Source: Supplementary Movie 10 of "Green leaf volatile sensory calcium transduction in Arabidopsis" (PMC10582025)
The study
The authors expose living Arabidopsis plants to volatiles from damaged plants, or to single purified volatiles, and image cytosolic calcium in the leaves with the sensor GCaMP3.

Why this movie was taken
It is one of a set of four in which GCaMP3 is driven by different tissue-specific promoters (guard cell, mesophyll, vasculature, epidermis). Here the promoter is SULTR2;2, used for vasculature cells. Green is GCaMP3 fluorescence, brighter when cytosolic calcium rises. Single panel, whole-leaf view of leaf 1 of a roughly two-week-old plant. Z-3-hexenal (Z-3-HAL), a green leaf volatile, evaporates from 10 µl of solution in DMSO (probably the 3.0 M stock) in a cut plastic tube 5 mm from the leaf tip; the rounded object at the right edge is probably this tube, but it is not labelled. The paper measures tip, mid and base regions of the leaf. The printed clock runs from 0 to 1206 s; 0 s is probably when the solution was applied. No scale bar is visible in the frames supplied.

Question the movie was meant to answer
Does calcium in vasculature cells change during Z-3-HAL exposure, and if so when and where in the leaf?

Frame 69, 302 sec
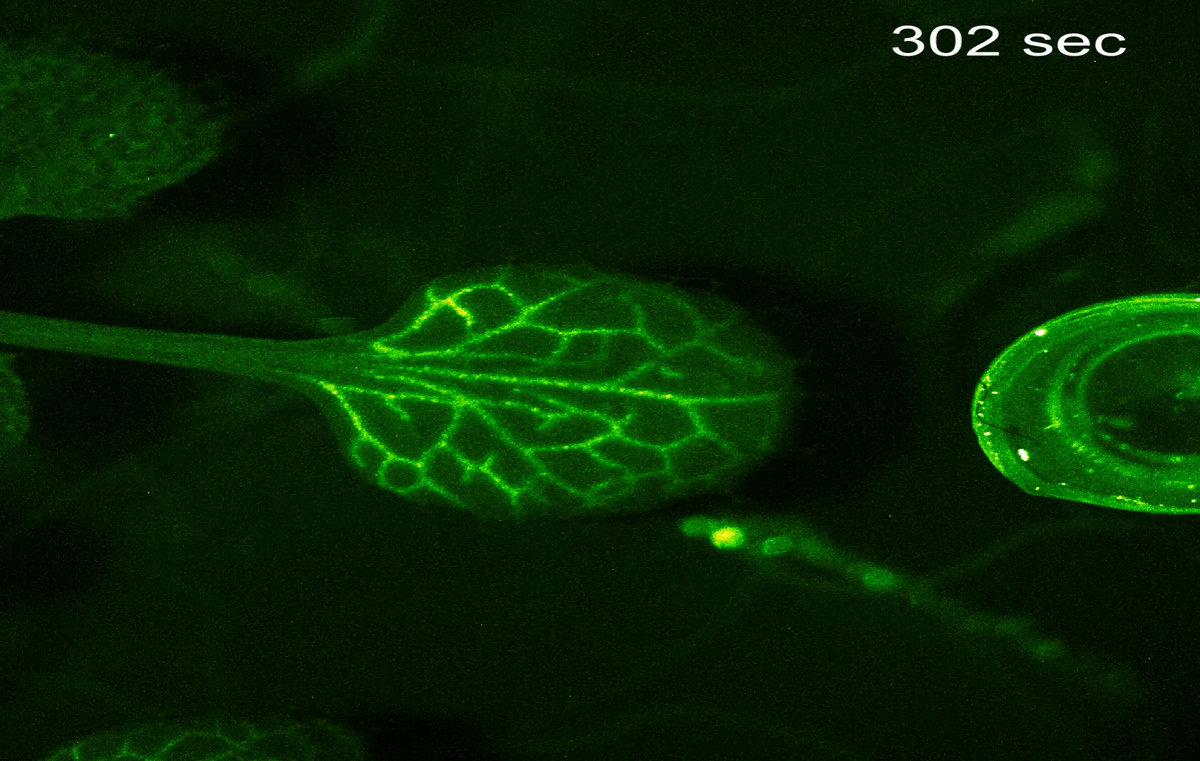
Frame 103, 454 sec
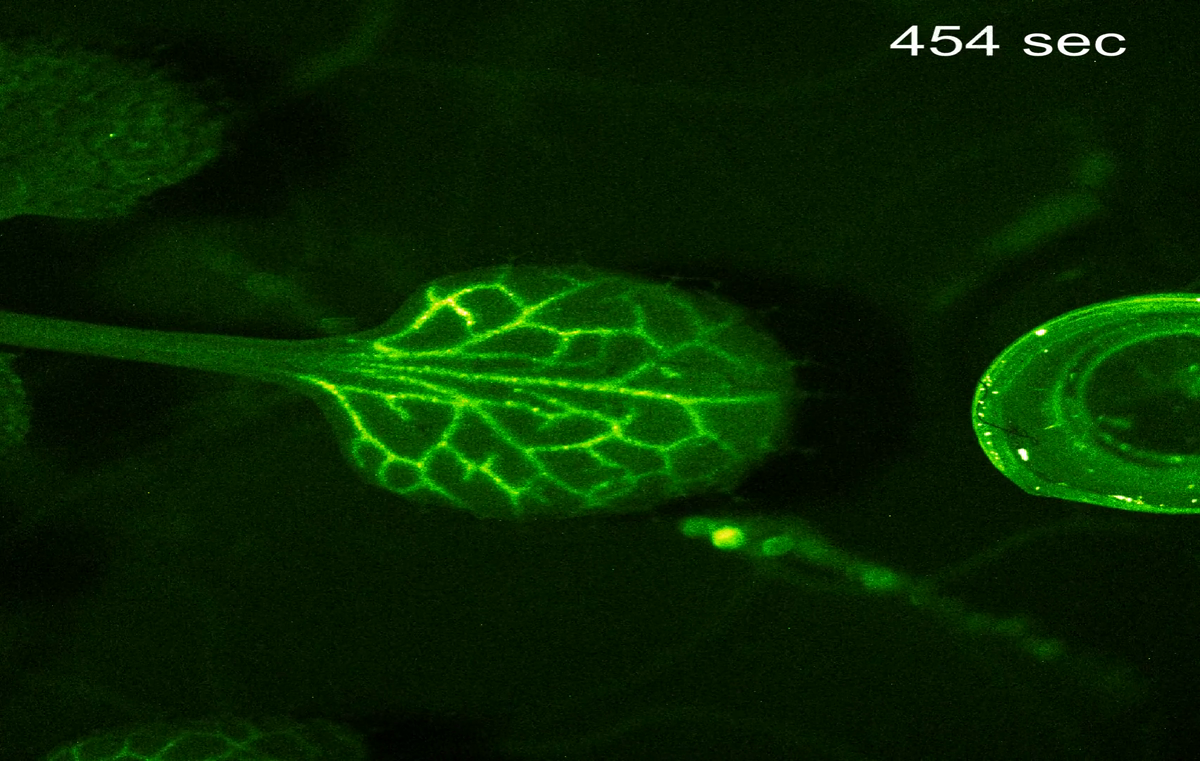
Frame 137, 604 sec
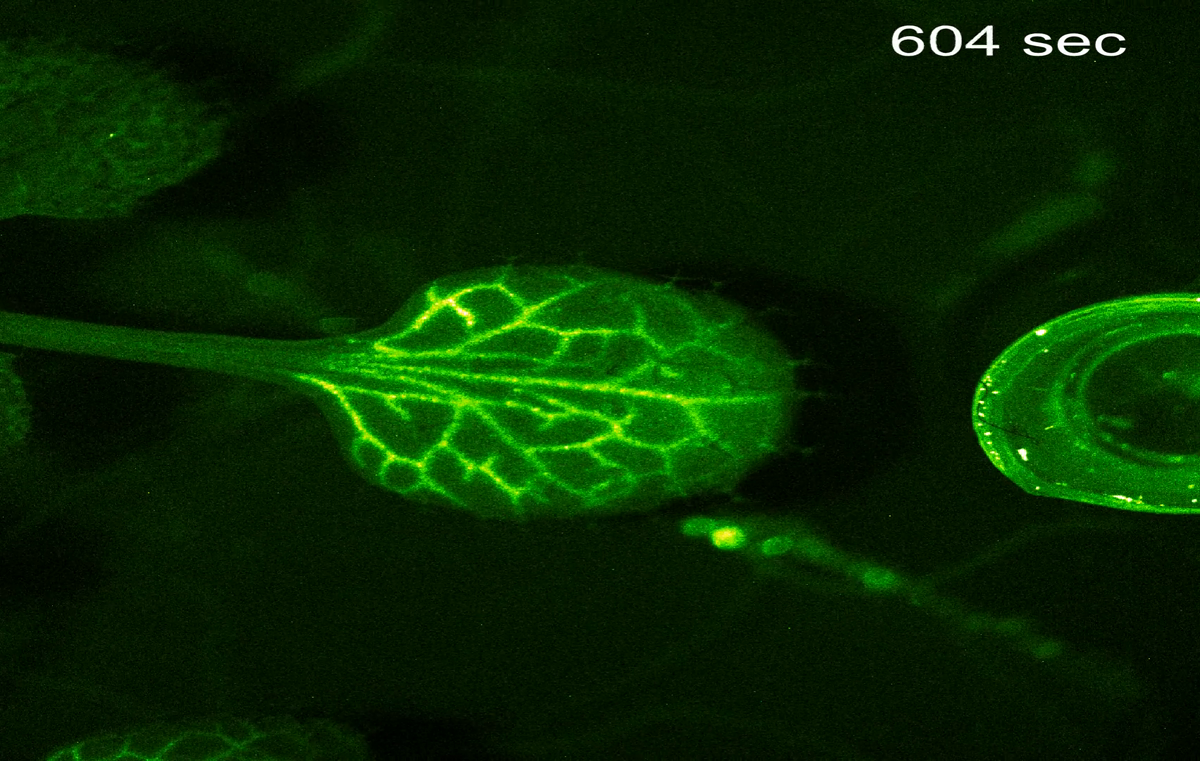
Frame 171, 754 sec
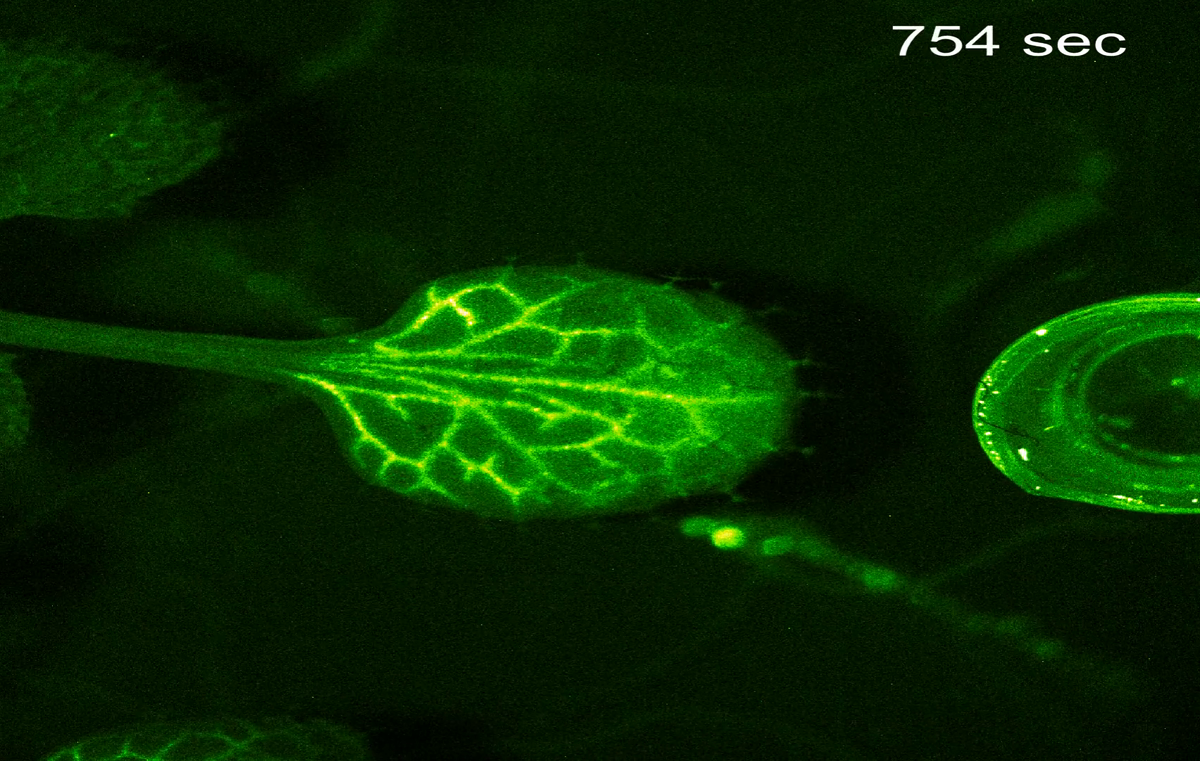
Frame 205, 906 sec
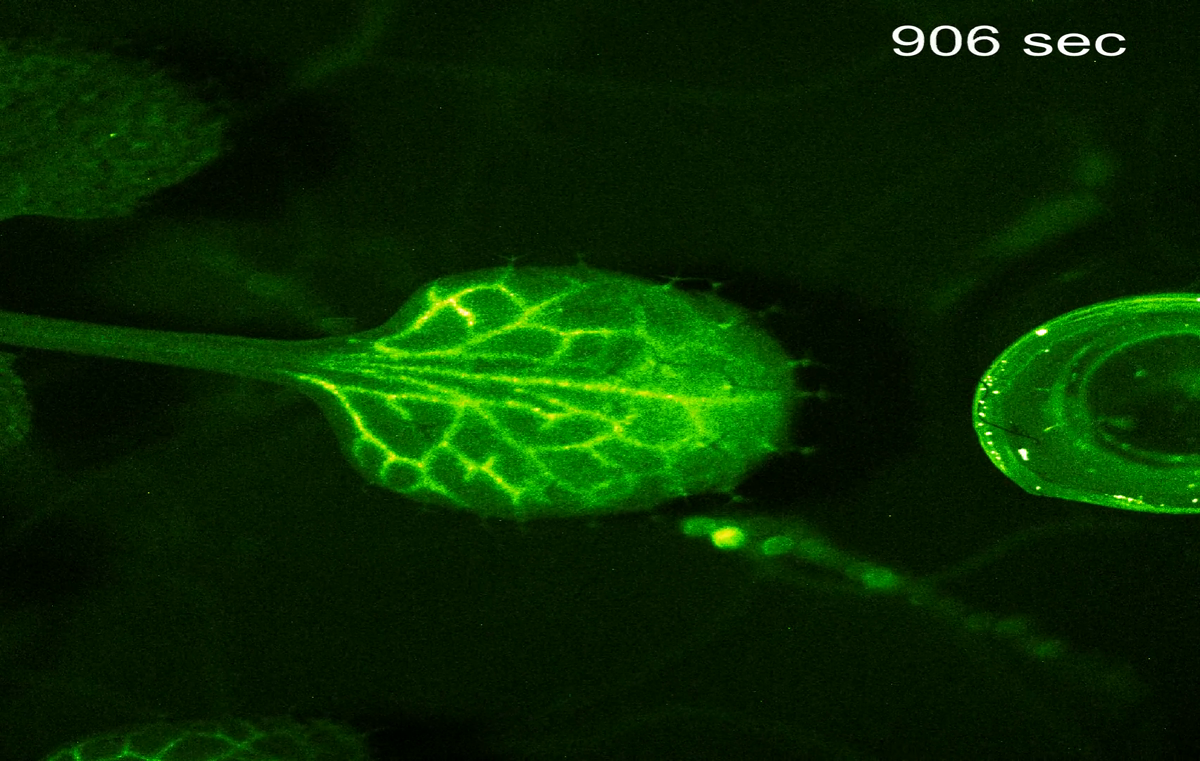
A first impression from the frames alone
A second, slow glow between the veins spreads from the tip over minutes and is separable from the fast vascular calcium response. Seen: after the vein wave is over, tissue between distal veins brightens from about 250 s and keeps brightening to 1206 s, while basal veins plateau and then sag. The earlier notes put distal areoles at about four times rest at the end, against under two for a basal areole ringed by bright veins. Scattered vein light is therefore a poor explanation. The beaded strand beside the leaf stays steady, which argues against an illumination change. Known: SULTR2;2 is a bundle sheath/vascular promoter, and Z-3-hexenal is a reactive aldehyde. Inference: the glow could be autofluorescent aldehyde adducts, oxidative or membrane damage, air spaces flooding with leaked water, or slow calcium rise in weakly expressing mesophyll. If it is not GCaMP3, tip-region traces of whole-leaf calcium under high vapour doses would be inflated at late times.

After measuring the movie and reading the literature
Late leaf glow spills beyond the sensor cells
Minutes after the expected calcium response to a leaf-damage vapour, a second slow glow filled the tissue between the marked cells in one vein-sensor leaf and one stomata-sensor leaf, so late whole-leaf readings may not show calcium in the named cell type; what causes the glow is untested.

What would settle the cause, a sensor-free leaf at the same dose and gain, is not in this paper's movies, so the mechanism is untested.

In this vascular-sensor leaf, hexenal vapour first lights the veins. Distal veins reach 2.4 times rest by two minutes, dip, and rise again to about four times by ten minutes. Tissue between the veins barely changes in the first wave, begins to brighten at about 250-350 s, and climbs to the end, reaching 5.5-6.8 times rest near the tip and 2.5 times at the base. All 15 areoles measured rise, and scattered vein light predicts about a tenth of it. Neighbouring strands, tube and background are steady. The observation is real, with two corrections: basal veins plateau rather than sag, and the tip leads by only about 100 s, unevenly.

A line with sensor elsewhere is informative. In the guard-cell leaf, stomata stand out early and then lose contrast (87 to 22 grey levels at the tip by 800 s), while tissue between them rises about five- to sixfold by 1195 s. Hair spots appear late in both leaves, though I picked them because they brightened. So in two plants of two lines, late light comes from outside the named cells. The mesophyll line peaks by about 170-250 s at the tip and then falls, which makes weak mesophyll sensor a poor account.

Two explanations remain close. One is fluorescence needing no sensor, such as aldehyde adducts; glutaraldehyde does this in fixed tissue. The other is promoter leak reporting a true late epidermal calcium rise; some pGC1 plants show epidermal reporter, and the epidermal line keeps the same schedule as the areoles. Several measurements go against the first. Dim tip patches in the mesophyll movie stay flat from 450 to 1195 s (28.0 to 26.3), where a shared glow should add roughly 11. Roots there do not brighten, while the epidermal-line root does strongly. Timing differs between the guard-cell and vascular leaves. Blocker and n-hexanal controls were flat, though in bright 35S plants read early. I put sensor-free fluorescence at about 45% and leak at about 38%.

The paper plots these late rises as calcium in the named tissue (Fig. 6), while its confocal guard cells are near baseline by 300 s (Fig. 7g). Early onsets in the guard-cell and mesophyll lines are not challenged here. Late amplitudes and tissue assignment in the guard-cell and vascular lines are in question, from one plant each; the published vascular average is much smaller than in this movie.

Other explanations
1. Leaky sensor in epidermis and hairs plus real late epidermal calcium: about 38%. For: ATML1 tip rises on the same schedule as SULTR2;2 areoles (440/653 versus 445/679 s at 25/50%); confocal ATML1 outlines pavement cells at 750 s (Fig. 7f); pGC1 leak into epidermis noted in some plants of another reporter line; explains why RBCS1A lacks the late rise. Against: needs leak from two unrelated promoters. Test needed and not run: expression maps of these lines.
2. Weak mesophyll GCaMP3 in SULTR2;2: about 9%. For: leaf interior; a small 1.1-1.2x areole step at 100-200 s; LaCl3/EGTA abolish the response in 35S plants. Against: kinetics, hairs, and recurrence in GC1.
3. Flooded air spaces or optical clearing: about 5%. Against: hairs have no air spaces; guard-cell contrast falls as gaps brighten. Not tested directly.
4. Scattered vein light, illumination, gain or focus: about 3% together.
The paper's blocker test (to 500 s) and n-hexanal test (read at 400 s) stayed flat, which on its face goes against autofluorescence. They used bright 35S plants; in the one 35S movie opened the tube is p99 4 versus 196 grey levels here, so a glow of this size would be a few grey levels. Exposure settings per movie are not given, so this is an estimate, and n-hexanal is a different aldehyde.

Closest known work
Nearest opened: PMC10582025 (source): same movies and traces; the late rise is assigned to calcium in the named tissue. Left as new: that late light in 2 lines comes from outside the named cells.
PMC7288016 Autofluorescence in Plants (opened, passages): glutaraldehyde induces protein autofluorescence in plant tissue and autofluorescence can confound GFP; not volatile aldehydes, live leaves or calcium imaging.
PMC11583915 glutaraldehyde-enhanced autofluorescence (opened, passages): broad spectra at 488 nm excitation, slow to form; fixed samples, a dialdehyde; formaldehyde about 30-fold weaker, so not every aldehyde does this.
PMC2323621 pGC1 promoter (opened, passages): guard-cell specific, with epidermal reporter in some plants; supports the leak rival.
PMC3927637 (search abstract only): autofluorescence limits cameleon imaging in mesophyll.
None of 7 searches returned a paper whose title or opening reports hexenal-induced green glow in living leaves.

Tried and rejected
Rejected: scatter from veins, illumination or tube drift, areole saturation. Disfavoured: late mesophyll calcium, by RBCS1A kinetics. Tube brightness as a gain standard between movies is only rough: black level, saturation and placement differ. In RBCS1A the net +14 in dim tip patches (12.5 -> 26.3) matches tube-scaled glow in size but not in timing, because it is flat after 450 s, so it does not support the glow. Confocal GC1: non-guard area 0.11-0.15, then 0.33 by about 190 s, guard cells 12 -> 64 -> 26; ends too early. One ATML1 box missed the root and was redone with a bright-pixel mask. An earlier draft gave hair rises of 14-37; the measured range is 20-37.

